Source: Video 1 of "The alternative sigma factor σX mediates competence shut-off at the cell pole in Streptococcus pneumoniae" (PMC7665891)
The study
Competence is a short-lived state in which pneumococci can take up DNA. The authors use fluorescent fusion proteins to ask where in the cell the proteins that switch competence on and off are found. One is DprA, already known to act both in transformation and in ending competence.

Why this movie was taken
It is part of the basic description of DprA-GFP in live cells. The fusion is made from the native dprA locus (strain R3728 in the matching figure; the caption names no strain), in cells that cannot induce competence by themselves. Competence is induced by adding the peptide CSP, and cells are imaged on an agarose slab. Left: fluorescence (green, DprA-GFP); middle: overlay; right: phase contrast. Images were taken every 5 min; the printed clock runs from 10 to 35 min post CSP. The file has many more frames than time points, so images are probably repeated. Scale bar 2 µm.

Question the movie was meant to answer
How is DprA-GFP distributed within individual cells after competence induction, and does this distribution change over time?

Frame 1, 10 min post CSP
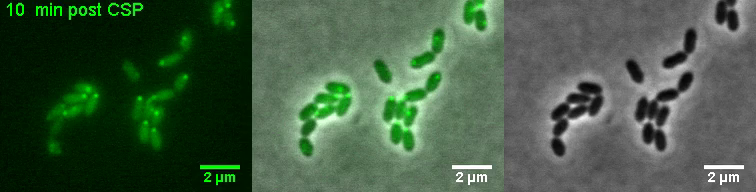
These pneumococci are already well into the competence response, and most have gathered part of their DprA in a focus, usually at one end of the cell. From other work, CSP activates the membrane kinase ComD, which phosphorylates ComE; ComE~P turns on the early genes, including the one for the sigma factor ComX, and ComX turns on late genes such as dprA. DprA then protects incoming single-stranded DNA and loads RecA onto it, and it also binds ComE~P to shut the circuit off. Because these cells cannot start competence themselves, the added CSP sets a common clock, and DprA-GFP from the native locus reports both how much DprA is made and where it goes.

At 10 min, every cell has diffuse cytoplasmic DprA-GFP, and about three quarters also carry a compact focus, most often at or near one pole. One isolated cell is dim and has no clear focus, and a cell in the tail of the left-hand group is just as dim, so cells differ in DprA level or timing. A focus at only one pole suggests an anchoring site rather than random clumping, probably a partner protein there, although aggregation of the fusion is not excluded. In *Bacillus subtilis*, DprA gathers at a single pole with the DNA-uptake machinery (PMC2216020), but pneumococcal uptake proteins such as EndA gather at midcell (PMC3764208), so the partner here may be a different one. The coming frames test whether these foci persist, move or dissolve as competence closes.

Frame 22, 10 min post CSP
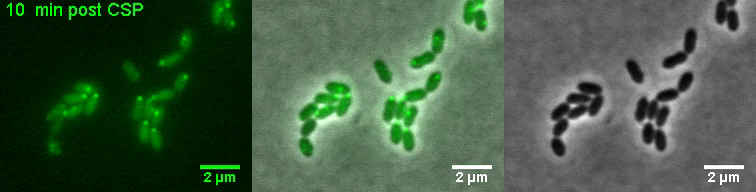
The cells show no change here, because the clock still reads 10 min post CSP and this is the same time point held on screen. DprA-GFP sits in the same foci over the same diffuse cytoplasmic pool, and the isolated cell is still dim and without a clear focus. Since no biological time has passed, the unchanged foci are not evidence that DprA is stably anchored; a focus that exchanged molecules every few seconds would look identical. The first real test comes at 15 min, when foci that reflect a specific, competence-linked site should be found again at the same place in the same cells, and the dim cell may show whether it is merely late or a weak responder.

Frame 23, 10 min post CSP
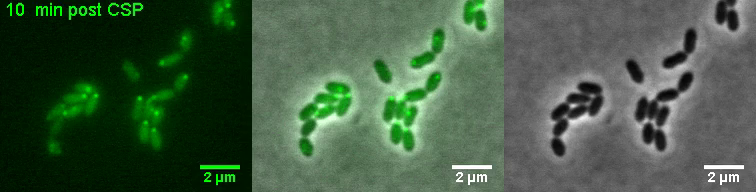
No time has passed for these cells: the clock still reads 10 min post CSP and the same time point is being held, so there is no change in DprA-GFP to explain.

The still pattern does refine one point. In the two joined pairs beside the main cluster, the clear foci lie in the half of the cell away from the junction with its sister, two of them right at the free end. If the junction is the latest division site, the free end is the older pole, so DprA may favour the old pole, though this is too few cells to decide. At least one of these cells, the upper one of the upper pair, has its focus between the pole and midcell. That could be a focus not yet settled at the pole or a second kind of site, and only later time points can separate these.

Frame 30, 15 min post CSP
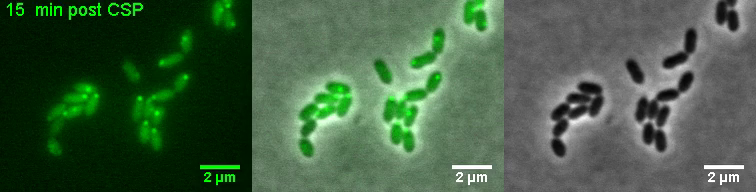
The cells are keeping DprA at the sites chosen by 10 min while still accumulating it. After five real minutes, each clear focus is back at the same place in the same cell, and the surrounding cytoplasm is about a fifth brighter across the field. From other work, late-gene transcripts peak near 13 min and are largely gone by 17 min (PMC3661451), so the rise fits recent output of the ComX-driven *dprA* gene and continued translation, although GFP finishing its maturation, or a small difference in focus or exposure, could contribute.

Persistence at one pole argues against short-lived random clusters and favours a lasting site, probably a bound partner. It does not show that individual molecules stay put, nor exclude a stable aggregate. The off-pole foci, in the upper cell of the upper joined pair and in the uppermost cell of the left-hand group, also keep their places, which weakens my idea that such a focus is still settling toward the pole.

The isolated cell remains dim, with only a faint enrichment at one end. Its diffuse DprA-GFP has risen by about 15%, close to the rise in the others, so it has responded to CSP but contains less. Cell outlines barely change, so growth has not noticeably diluted DprA.

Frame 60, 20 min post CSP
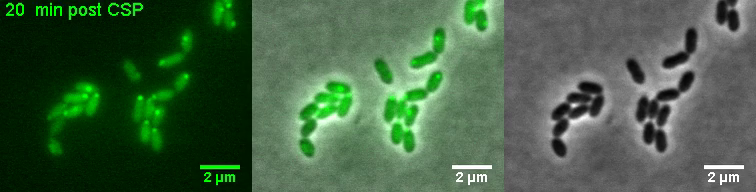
The cells are still adding DprA, but the gain now shows mainly in the cytoplasm, while the established foci stay put. Diffuse DprA-GFP rises by roughly another 15% in the clusters, the joined pairs and the isolated cell alike, and each clear focus remains at the same place in the same cell. Most foci gain less than that. The one in the lower left cell of the right-hand group does not gain at all, so it stands out less, whereas the off-pole focus of the upper joined pair clearly brightens.

This could mean the focal site has limited capacity, set by the amount of an anchoring partner, so that extra DprA stays diffuse. Release from the foci could also contribute, and bright foci near display saturation may hide further gain. An aggregate growing freely would be expected to draw in more of the new protein, so that idea is slightly weakened.

The isolated cell remains dim, and its faint enrichment at one end persists, so it may localise DprA normally at low abundance.

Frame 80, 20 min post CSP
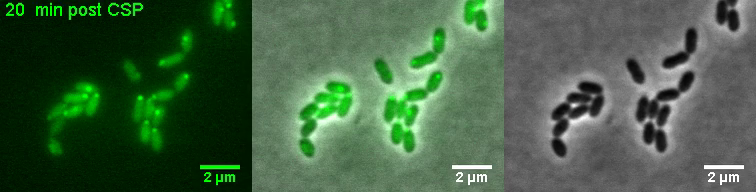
No biological time has passed for these cells: the clock still reads 20 min post CSP, so the unchanged DprA-GFP says nothing new about turnover or anchoring.

The still pattern does show that the amount of DprA alone does not set the strength of a focus. In the lower joined pair, the outer cell has a bright focus at its free pole. Its sister has slightly more diffuse DprA-GFP, yet its own focus, at the far end where it touches the cluster, rises less than half as far above the cytoplasm. The sister may have less anchoring partner, perhaps because the partner was shared unequally at division, though a focus slightly out of the focal plane would also look weaker.

The off-pole focus in the upper cell of the upper joined pair still lies between pole and midcell, and gives no sign that it is settling at the pole.

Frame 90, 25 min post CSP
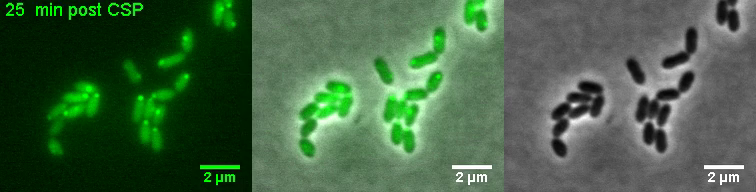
These cells keep DprA at the same sites 25 min after CSP, with no sign that the foci are dissolving. Each clear focus remains at its 20 min position, while diffuse DprA-GFP rises by about another 10% in most cells, with the upper joined pair gaining most and the lower left cell of the right-hand group not at all. From other work, late-gene transcripts are largely gone by 17 min (PMC3661451) and DprA is stable for at least 80 min (PMC6066662), so the signal probably reflects protein that outlasts its mRNA, and the continued rise probably owes much to GFP still maturing. Shut-off would therefore not require DprA to leave its site, though this reporter cannot show whether ComE~P is bound there.

The foci between pole and midcell, as in the upper joined pair, have not moved poleward, so they are probably held at a different position rather than in transit.

The isolated cell is still dim, but its DprA-GFP has climbed by nearly half since 10 min, the same proportion as in its brighter neighbours, and the enrichment at one end is now becoming a recognisable focus. It therefore follows the common time course at a lower level.

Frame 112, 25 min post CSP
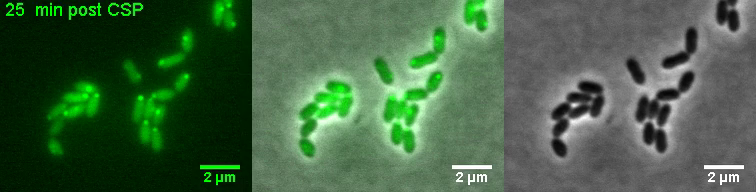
No biological time has passed for these cells: the clock still reads 25 min post CSP, so the unchanged DprA-GFP foci add nothing about anchoring, turnover or shut-off.

The held pattern does help with cell-to-cell variation. The isolated cell is not the only low-level one: in the tail of the left-hand group, the second cell from the end is similarly dim and has no clear focus, though it is linked to brighter neighbours. Being alone therefore does not explain low DprA. Since all cells received the same CSP, the difference probably lies inside the cells, for example in ComD or ComE levels or general protein synthesis. Stray light from neighbours makes packed cells look somewhat brighter, but the joined pairs outside the clusters also outshine the isolated cell, so crowding alone cannot account for the variation.

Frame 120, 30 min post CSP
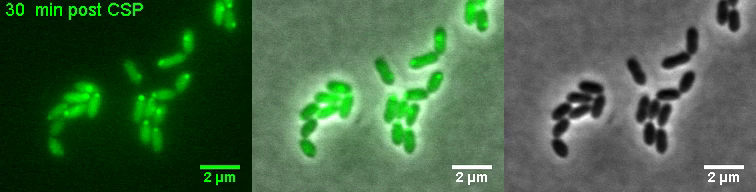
These cells still hold DprA at its established sites 30 min after CSP, when competence, which lasts about 25 min in other work (PMC5696345), is normally well into shut-off. Each clear focus is found again at the same place in the same cell, and the cytoplasm is nearly a tenth brighter again in most cells. The signal therefore probably reflects long-lived DprA-GFP, with GFP maturation or a little late synthesis adding to it.

The foci do not change together. In the left-hand cluster, one at the end of the upright cell stands out less, because its cytoplasm brightens while the focus does not. The isolated cell does the opposite: still dim overall, it now shows a distinct focus at the end where DprA was only faintly enriched before. That argues against a coordinated release of DprA, although small focus shifts could explain part of the differences. It also shows that a cell with little DprA can build a focus, at the same kind of site, only later or more slowly than its neighbours.

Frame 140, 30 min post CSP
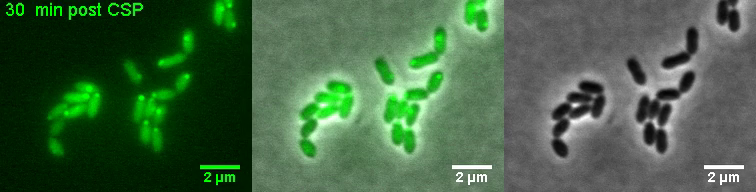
No biological time has passed for these cells: the clock still reads 30 min post CSP, so the unchanged DprA-GFP adds no evidence about anchoring, turnover or shut-off.

The held pattern does bear on my guess that DprA favours the old pole. In the right-hand group, the lower left cell has its focus at the end facing the upper cells, while its free end has none. If it and the cell above are recent sisters, which this movie cannot establish, that end is the newer pole. A strict old-pole rule is therefore doubtful, and DprA may use whichever site carries its partner.

The right-hand cell of the upper row also has its focus away from either tip, on the flank beside its neighbour. Unless that signal belongs partly to the neighbour, it is another off-pole site, so a pole is a common position for DprA but probably not a required one.

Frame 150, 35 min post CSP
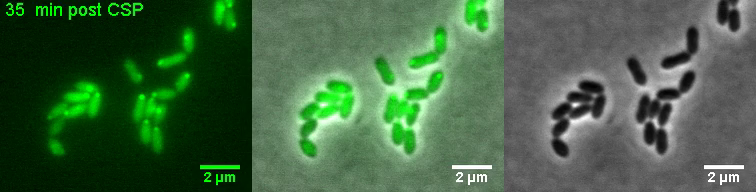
These cells still hold DprA at the same sites 35 min after CSP, but several foci now stand out less from their cytoplasm. The loss of contrast is clear in the off-pole focus of the upper joined pair and, more slightly, in the foci of the right-hand group's lower cells. These foci are about as bright as at 30 min, while diffuse DprA-GFP has risen by roughly another 6% in most cells and by more in the upper pair. The simplest reading is that the cytoplasm is catching up, not that the foci are emptying. A small release hidden by the rising pool is not excluded, and the upper pair's focus is close to display saturation.

Other foci hold or gain contrast, including the one in the isolated cell, so there is no coordinated release of DprA as competence closes. The strong polar focus in the right-hand group's upper-left cell stays prominent.

Over 25 min, DprA therefore keeps its place in each cell while the cytoplasmic pool grows by about 75% and the cells enlarge by about 10%, so dilution has been outpaced. No focus clearly relocates. The isolated cell is still dim, but it has risen in the same proportion as the rest. Identifying the anchor would need a labelled candidate partner or its deletion.

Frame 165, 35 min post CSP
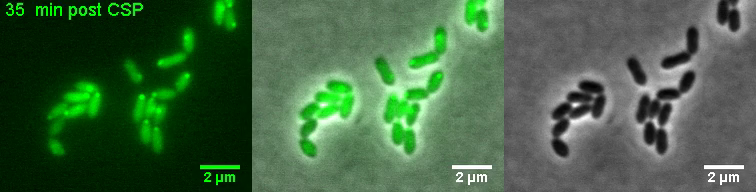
No biological time has passed for these cells: the clock still reads 35 min post CSP, so the unchanged DprA-GFP cannot show whether the softer foci are releasing protein.

Photobleaching is a further thing that could keep foci from brightening. If DprA in a focus exchanges only slowly, repeated imaging could bleach the older molecules held there while newly matured DprA-GFP keeps the cytoplasm bright. A focus could then lose contrast without losing any DprA. Rapid exchange would instead even out bleaching between the two pools. Nothing here requires bleaching, because total cell signal rose at every time point, and photobleaching recovery of single foci would be needed to measure the exchange.

The movie therefore ends with DprA still both diffuse and concentrated, usually in a single focus per cell and often near a pole. It shows lasting placement through a window when, from other work, competence is closing, but not whether the foci eventually disappear.

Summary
Added CSP starts competence in these pneumococci. From other work, it activates ComD, which phosphorylates ComE. ComE~P drives production of ComX, which switches on late genes such as *dprA*. DprA then loads RecA onto incoming DNA and binds ComE~P to shut the circuit off.

At 10 min post CSP, every cell already contains diffuse DprA-GFP, and about three quarters have concentrated some of it in a focus, often near a pole. The cytoplasmic pool then grows at every time point, by about 20% at first and about 6% in the last step, to roughly 1.75 times its 10 min level in a typical cell. The foci stay in place and gain much less. From other work, late transcripts are largely gone by 17 min (PMC3661451) and DprA is stable (PMC6066662), so the later rise probably owes much to GFP maturation. By 35 min, several foci stand out less, mainly because the cytoplasm around them has brightened; they have not clearly dimmed. One isolated cell stays dim but rises in the same proportion as the others, and a distinct focus emerges at one of its ends between 25 and 30 min. The anchoring partner, if there is one, is not visible here.

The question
DprA-GFP is both diffuse and concentrated, usually in one focus per cell, often at or near a single pole and sometimes between pole and midcell. The 10 min frame shows this pattern, and all later time points show the clear foci at the same cellular sites. The distribution changes mainly in balance: the cytoplasm brightens steadily, so most foci become less distinct against it, while the isolated cell gains a focus. No focus clearly relocates.

The movie answers the question partly. It shows position and persistence clearly in these few cells, but it starts after most foci have formed, ends before they disappear, and cannot by itself establish how common polar foci are or measure protein moving between pools.

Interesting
1. The diffuse pool grows by about three quarters while the unsaturated foci stay roughly constant above it, so the focal site may have limited capacity, set by a partner protein. My confidence is moderate for these foci and low for the brightest ones, where display saturation could hide gains. Varying DprA and candidate-partner levels separately, with unsaturated quantification, would test this.

2. Some foci stay between pole and midcell, and one apparently faces a neighbouring cell rather than a free end. DprA may use sites other than the old pole. I am fairly confident of the off-pole positions, but not of pole age. Pneumococcal uptake proteins such as EndA gather at midcell (PMC3764208), so these mostly polar foci need not mark uptake sites. Tracking lineages before CSP, with a membrane marker and three-dimensional imaging, would resolve the pole question.

3. Cell area grows by only about 10% in 25 min, although the longest cells, such as the isolated one, lengthen by nearly a fifth, and no new separation is clear. Competence may be delaying division through ComM, as other work reports (PMC5696345), but slow growth on the slab is equally plausible. My confidence in a competence effect is low. Cells without CSP and cells lacking ComM should be compared on the same slab.

